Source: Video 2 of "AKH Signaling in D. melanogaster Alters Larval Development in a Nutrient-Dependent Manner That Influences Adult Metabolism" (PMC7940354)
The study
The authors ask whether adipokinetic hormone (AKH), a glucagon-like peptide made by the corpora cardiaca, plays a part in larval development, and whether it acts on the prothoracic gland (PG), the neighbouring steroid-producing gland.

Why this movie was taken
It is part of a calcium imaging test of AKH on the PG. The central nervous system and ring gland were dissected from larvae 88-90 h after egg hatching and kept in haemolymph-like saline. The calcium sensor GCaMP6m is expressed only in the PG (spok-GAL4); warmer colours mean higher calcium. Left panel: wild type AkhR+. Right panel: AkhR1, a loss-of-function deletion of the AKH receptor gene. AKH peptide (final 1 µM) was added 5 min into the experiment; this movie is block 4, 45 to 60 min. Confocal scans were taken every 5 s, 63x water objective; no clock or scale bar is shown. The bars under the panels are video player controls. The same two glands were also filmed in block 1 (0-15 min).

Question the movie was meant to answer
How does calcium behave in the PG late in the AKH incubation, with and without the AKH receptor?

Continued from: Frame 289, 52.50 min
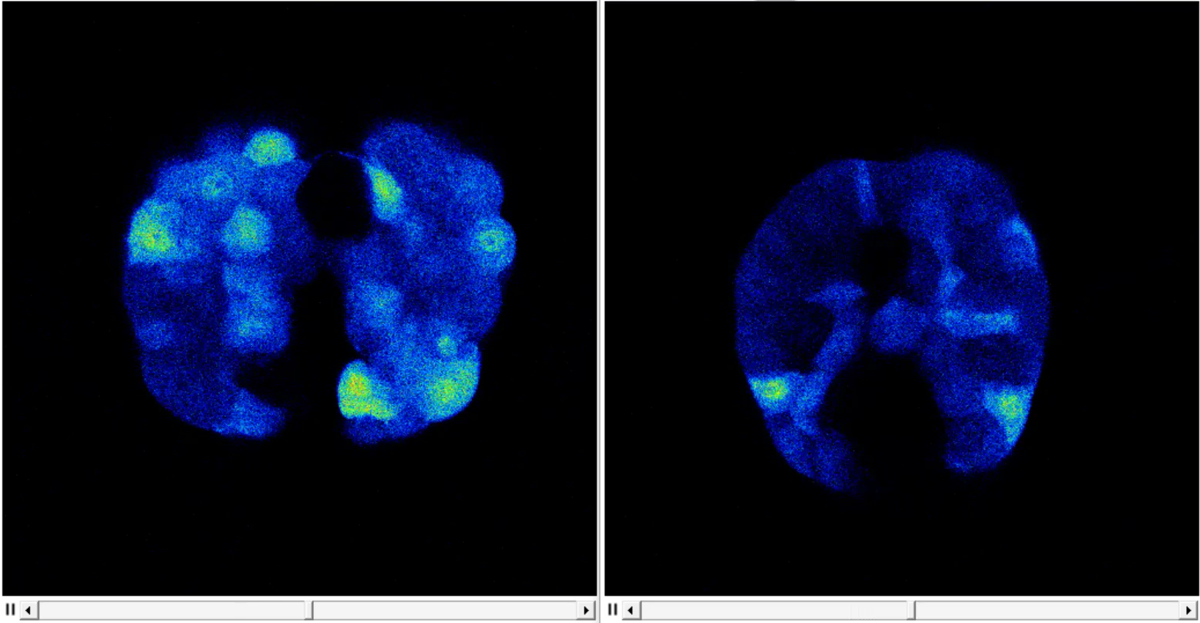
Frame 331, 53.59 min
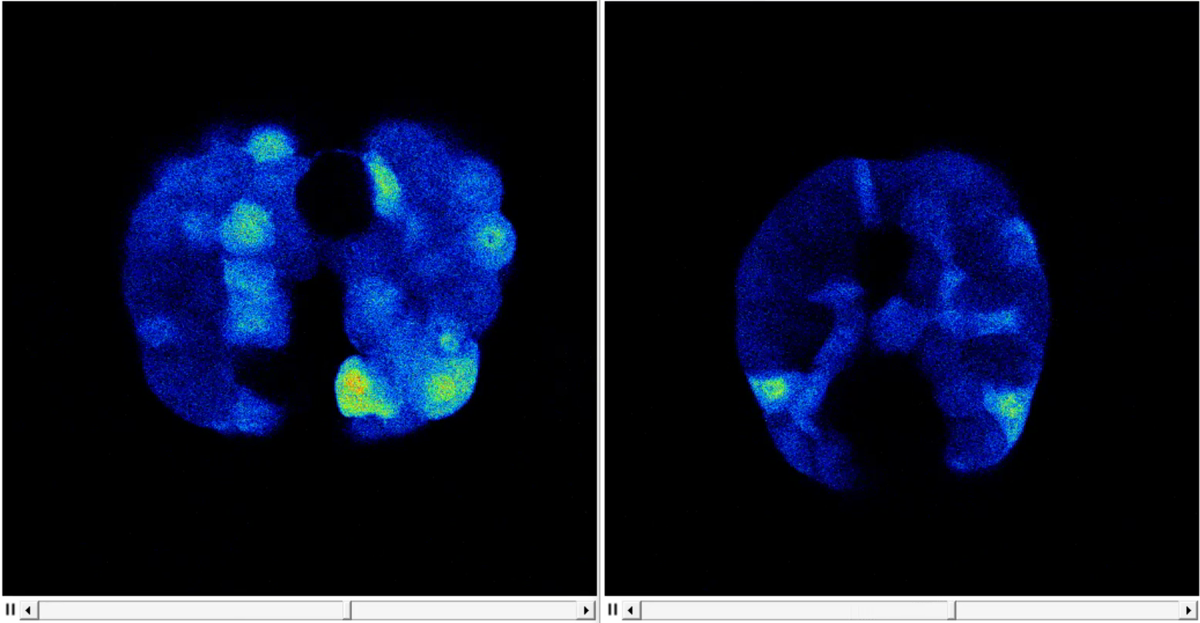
The wild-type lateral cell that stepped up near 52.0 min now clears its calcium, ending an event of just under a minute at half height. Its GCaMP6m signal halves by about 52.86 min and trails back to its neighbours' level by about 53.4 min. The weaker response of its inner neighbour fades over the same period, reaching rest slightly sooner. That parallel decline fits coupling or a shared trigger that has ended. The quiet tissue toward the other end of the lobe never joins in.

In the opposite lobe, the strongest cell at the end beside the midline dips slightly, then brightens from about 52.9 min to 53.59 min, without a step. Its bright lateral neighbour rises in parallel, as do midline-side cells of the other lobe, while the gland's end draws in slightly. Cells that far apart brightening together with a small displacement point to a changed optical plane rather than to slow calcium entry in one cell.

The AkhR1 gland starts no transient; its bright edge cells persist.

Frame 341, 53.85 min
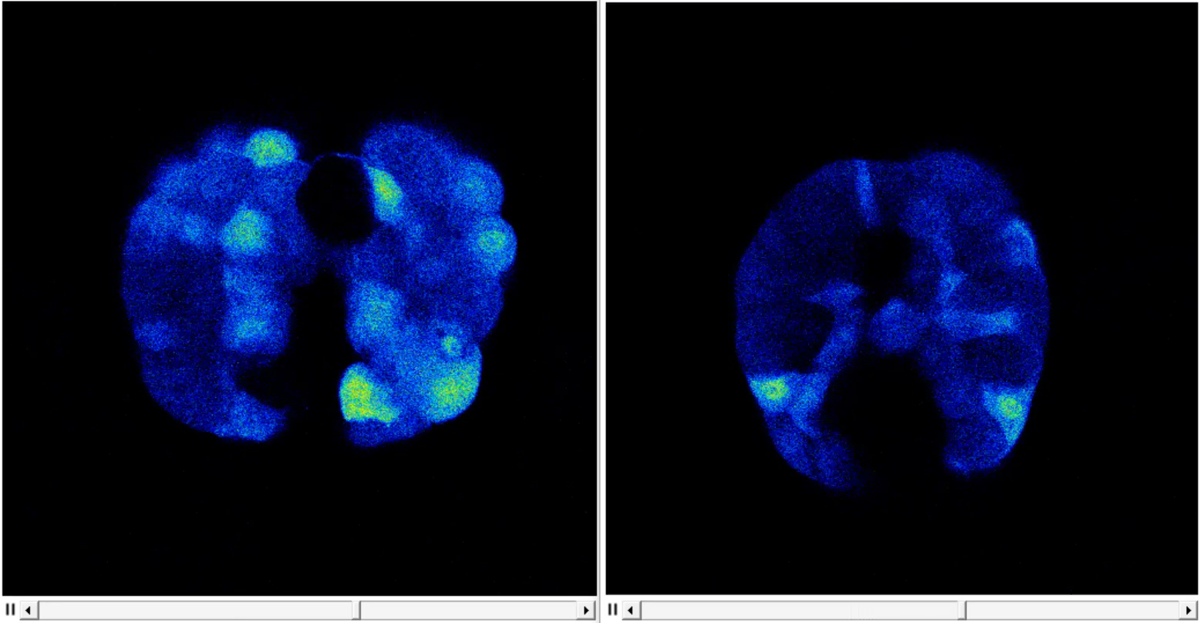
The wild-type gland moves here, and one of its cells probably starts a calcium rise at the same time. Between 53.67 and 53.72 min the outline broadens slightly and the end of one lobe pushes outward. The bright lateral cell near that lobe's end loses its central peak while its margin stays bright, and the strongest cell beside the midline loses its hottest zone in the same step. So many simultaneous changes fit a new optical plane, caused by slippage or a pull from attached tissue, better than calcium moving between cells. Since the strongest cell's earlier climb disappears with the shift, that climb was mostly a matter of plane too.

Against this general dimming, a midline-side cell of the same lobe, the one recruited near 50.6 min, brightens from 53.6 min and stays higher to the end. Moving opposite to its neighbours, it probably has a real second calcium rise, though the movement hides its exact onset. A faint lateral patch in the opposite lobe also brightens slightly by the end.

The AkhR1 gland neither moves appreciably nor fires, and its bright edge cells persist.

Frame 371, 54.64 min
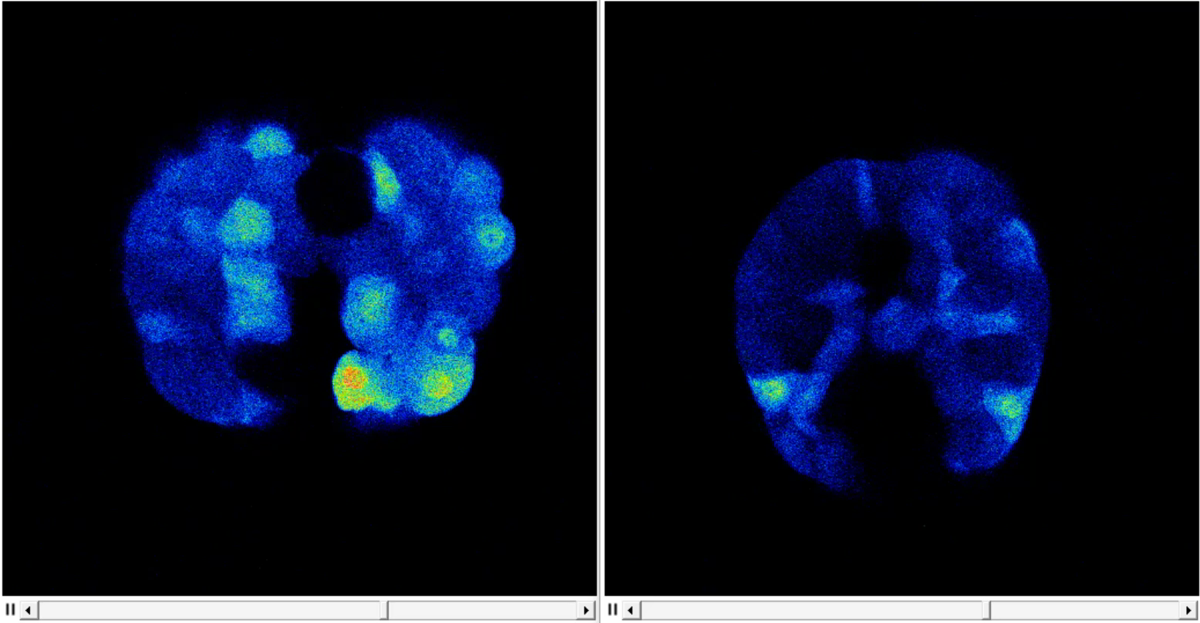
The wild-type gland is active at a low level and is then displaced more strongly than before. A midline-side cell in one lobe, already raised since 53.7 min, steps up again near 54.27 min. In the other lobe the cell bordering the midline cavity gives a weak transient at about 54.2-54.5 min, and the small inner cell beside the lateral one begins a slow climb from about 54 min, while the faint lateral patch swells briefly and fades. The gland's outline is steady then, so these are probably real, small calcium rises.

At about 54.55 min, between one scan and the next, the gland shortens at one end by a clearly larger amount than at 53.7 min. The strongest cell, its bright lateral neighbour and midline-side cells of both lobes brighten together, and the section of the cell near the front of the midline cavity shrinks. This is a new optical plane, probably from a pull by attached aorta, muscle or brain tissue, rather than a burst of signalling. It resembles the pre-53.7 view but goes beyond it, so the brightness of the strongest cell depends strongly on plane.

The AkhR1 gland stays quiet, with its bright edge cells unchanged.

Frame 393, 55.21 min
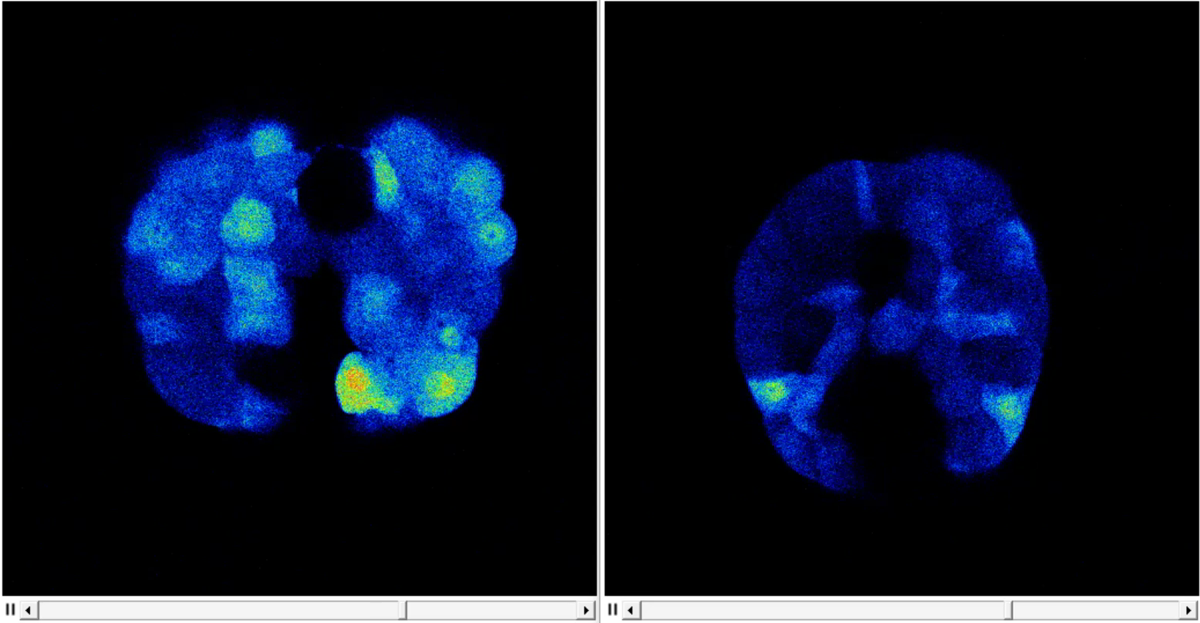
Several wild-type cells now raise their calcium, in both lobes at about the same time, while the gland stays in its displaced position. In one lobe the small inner cell beside the lateral cell, climbing slowly since about 54 min, jumps between 54.92 and 55.00 min and plateaus by 55.1 min; the lateral cell only starts to follow around 55.1 min. Cells farther along the lobe stay low. This is the third time the inner cell has led. In the opposite lobe, a lateral cell near the front of the gland ramps up from 54.7 to 55.0 min, and the large front cell beside it lifts from about 55.1 min. Within one lobe, release or entry passed through gap junctions could explain the order; across the lobes, a common trigger or coincidence is likelier than a wave, since the tissue between changes little. The displacement began before these rises and they differ in timing, so a change of plane alone does not explain them.

The raised midline-side cell of the second lobe loses GCaMP6m signal gradually while the strongest cell stays high, so its earlier rise was real calcium now being cleared.

The AkhR1 gland starts no transient, so broader recruitment here is seen only in the wild type, still one gland per genotype.

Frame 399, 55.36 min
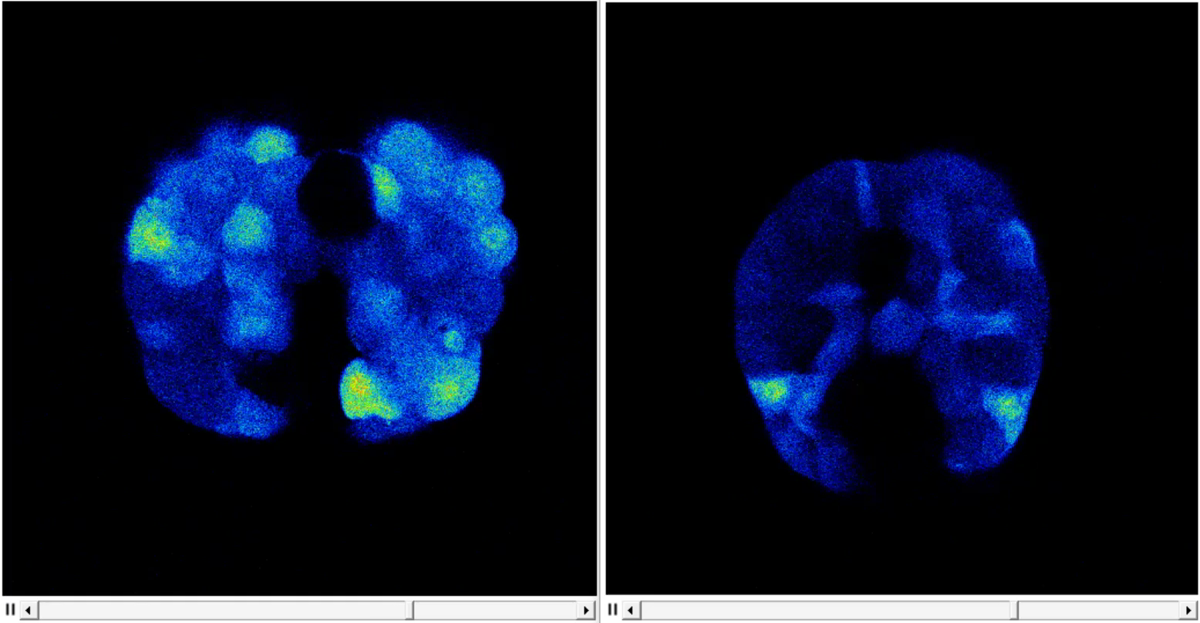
The lateral cell now breaks away from its neighbours with a regenerative-looking calcium rise. Its GCaMP6m signal jumps between 55.18 and 55.26 min and climbs further by 55.36 min, making it one of the brightest cells in the gland. Its inner neighbour, which had reached its own modest plateau some 10-15 s earlier, does not rise further and begins to decline. A smaller rise next door followed by one cell's steep rise fits a threshold: calcium or IP3 arriving from the inner cell may have primed IP3 receptors, which then amplified release in the lateral cell alone, although membrane entry or a shared delayed trigger would look similar. The full peak drives no further rise next door, so any coupling is weak or one-sided.

In the opposite lobe the raised lateral cell does not follow with a jump, and the large front cell only reaches a small peak, which argues against a strong gland-wide trigger. The strongest cell and its lateral neighbour dim as the gland starts to slide back towards its earlier position, so the changed optical plane probably explains that. The AkhR1 gland stays quiet.

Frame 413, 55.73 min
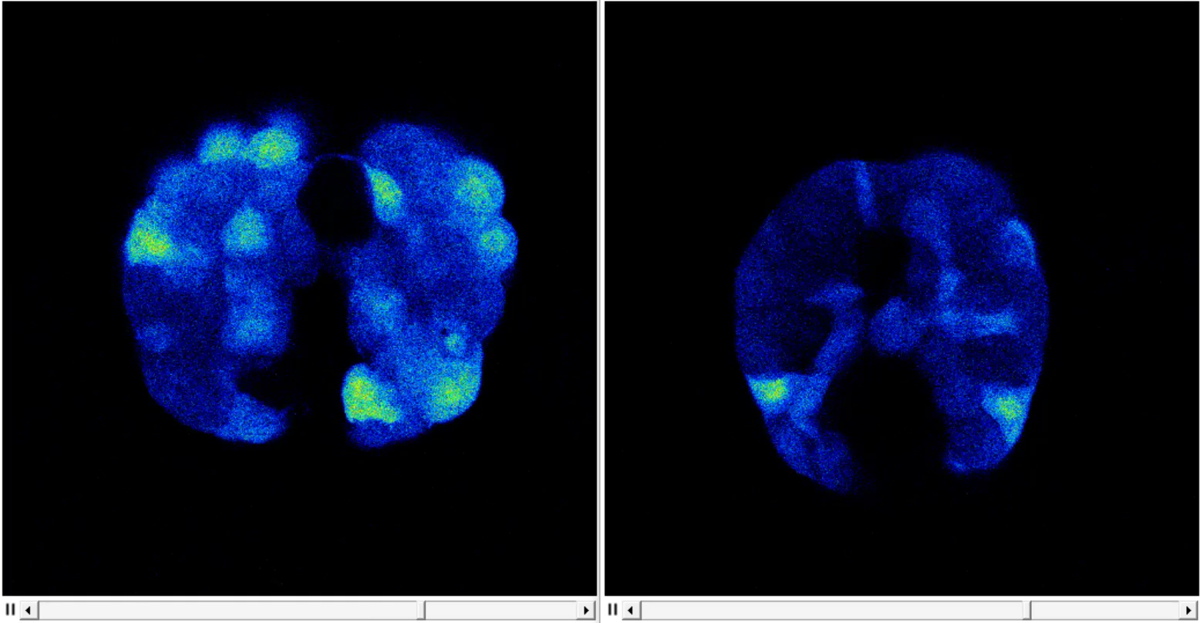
Wild-type cells at the front of the gland change calcium in opposite directions, one in each lobe, so their signalling is still under local rather than gland-wide control. In one lobe, a large front cell beside the midline cavity loses GCaMP6m signal from about 55.4 min and by 55.65 min is close to the level of dim tissue, probably as pumps outpace waning release or entry, though the gland's return to its earlier position may add to the drop. In the other, a dim cell climbs from about 55.3 min and approaches its already bright neighbour by 55.73 min. That neighbour may have primed it through gap junctions, but it had been bright without recruiting it, so independent activity is equally plausible.

The lateral cell that jumped near 55.26 min stays high while its inner neighbour begins to fade, further evidence that a full local peak does not spread. The strongest cell loses its peak as the gland settles back by about 55.45 min, which fits the plane change and not a separate calcium event. At 55.73 min the outline bulges slightly near the front, so the latest brightening, including in a lateral cell of the opposite lobe, may be partly focal.

The AkhR1 gland starts no transient.

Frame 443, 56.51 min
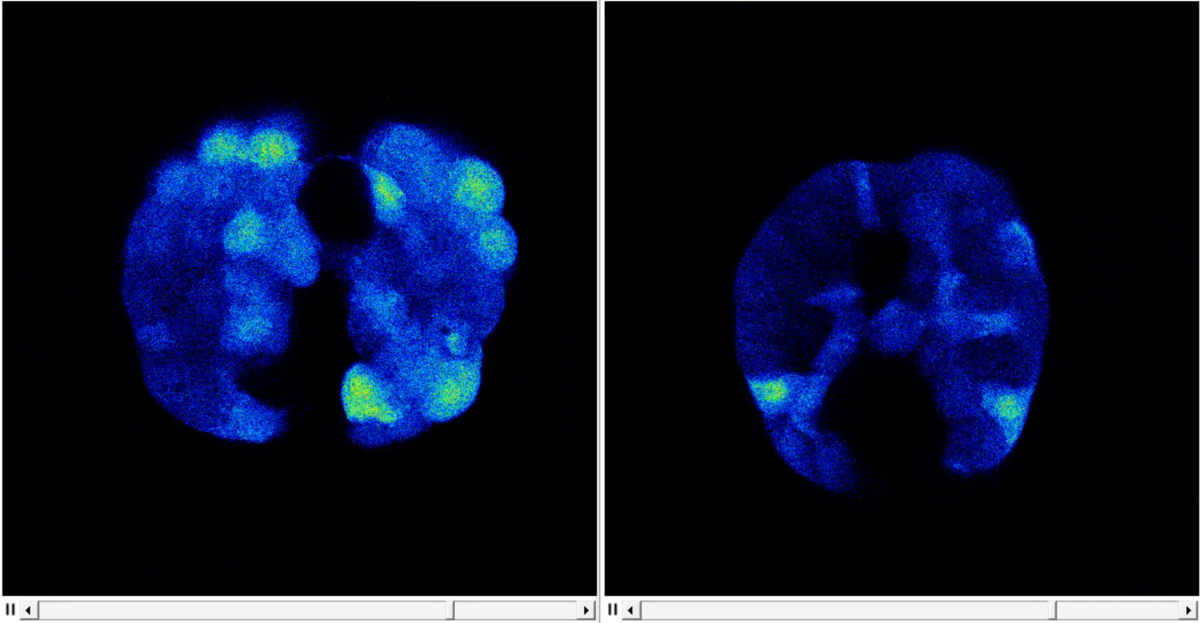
The wild-type lateral cell that jumped near 55.26 min now clears its calcium, ending an event of about a minute. Its GCaMP6m signal starts to fall near 55.8 min, halves by about 56.05 min and approaches its neighbours' level by about 56.4 min. Its inner neighbour clears alongside it and slightly ahead, and no other adjoining cell fires, so a full local peak did not recruit the surrounding tissue. The steep fall with a slower tail again fits release or entry shutting off while pumps finish the job.

From about 56.3 min, a previously dim cell in the same lobe, bordering the midline cavity, rises across its whole body and is still climbing at 56.51 min. The large front cell of the opposite lobe has been brightening gradually since about 56.0 min. The gland's outline is stable, so real calcium onsets are likelier than a focal shift; their overlap could be a shared trigger or coincidence, the more so because the cavity-bordering cell has risen weakly several times before without this partner. The front cell recruited near 55.3 min and the lateral cell of the opposite lobe also stay raised.

The AkhR1 gland starts no transient, and its two brightest edge cells persist.

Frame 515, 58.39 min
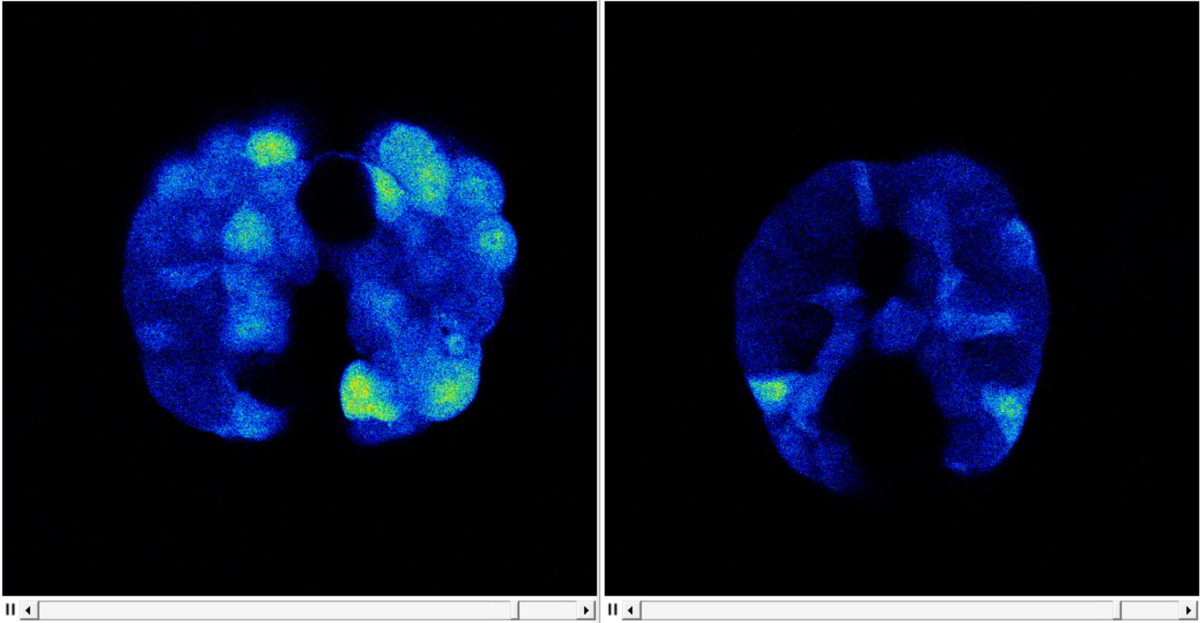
Two wild-type cells facing each other across the front of the midline cavity now signal repeatedly and largely in step. The cell bordering the cavity peaks near 56.6, 57.3 and 58.05 min; the large front cell opposite peaks near 56.6, 57.4 and 58.1-58.2 min, each time more strongly. Both dip in between, and the last two times the bordering cell reaches its peak about one scan, some 5 s, before the front cell. Three matched rises make a shared trigger or coupling more plausible than coincidence, though both start up together and the front cell's rise is simply slower, so a lead in peak does not prove which cell drives. By 58.39 min the bordering cell has cleared most of its rise while the front cell stays raised. Repeated peaks could reflect IP3-receptor cycling or renewed membrane entry.

Elsewhere signalling remains local. The front cell recruited near 55.3 min peaks near 56.8 min and then clears, while its neighbour stays bright. The lateral cell of the opposite lobe peaks near 57 min and declines slowly. From about 58.0 min the small inner cell that has led the lateral events brightens again, with the lateral cell still low.

The AkhR1 gland starts no visible transient, and its edge cells persist. The contrast fits AkhR-dependent activity but cannot prove it from one gland each.

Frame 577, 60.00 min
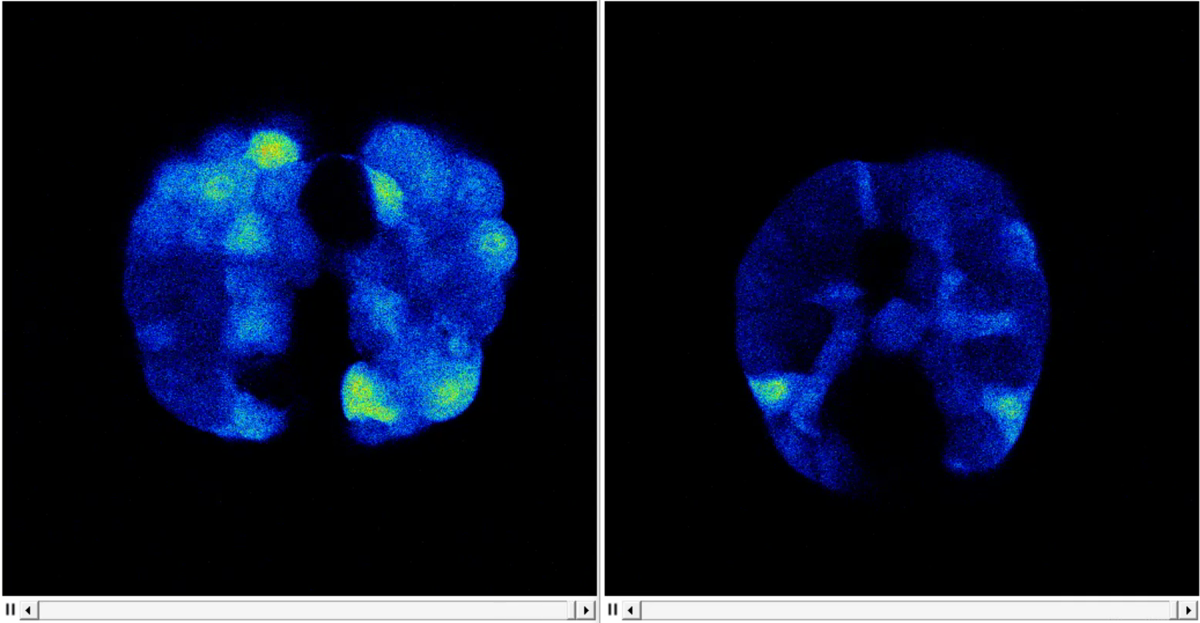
The large front cell of the wild-type gland fires again, about as strongly as before and for longer. Its GCaMP6m signal jumps by 58.65 min, stays high to about 59.19 min and has lost most of its rise by 60.00 min. The cavity-bordering cell opposite joins only weakly, with a small swell centred near 59 min, although the two peaked together strongly just before. An intermittent shared trigger or weak coupling fits this better than firm coupling.

In the opposite lobe the inner-then-lateral order appears a fourth time: the inner cell has been raised since about 58.1 min, and the lateral-edge cell follows from about 58.5 min, steeply by 58.65 min, peaks near 59 min and is nearly clear by 59.8 min. As it fades, the large cell further forward that fired near 51.2 min brightens gradually around a ring, probably cytoplasm surrounding its nucleus. Calcium or IP3 passing through gap junctions could explain this order, but the sharply bordered tissue behind stays dark, so any coupling is selective.

The AkhR1 gland again starts no visible transient, and its edge cells persist. After 55 min with AKH, wild-type signalling continues as local events in single cells or small groups, while AkhR1 showed one clear transient in this block. That fits AkhR sustaining PG activity, though only more glands could establish it.

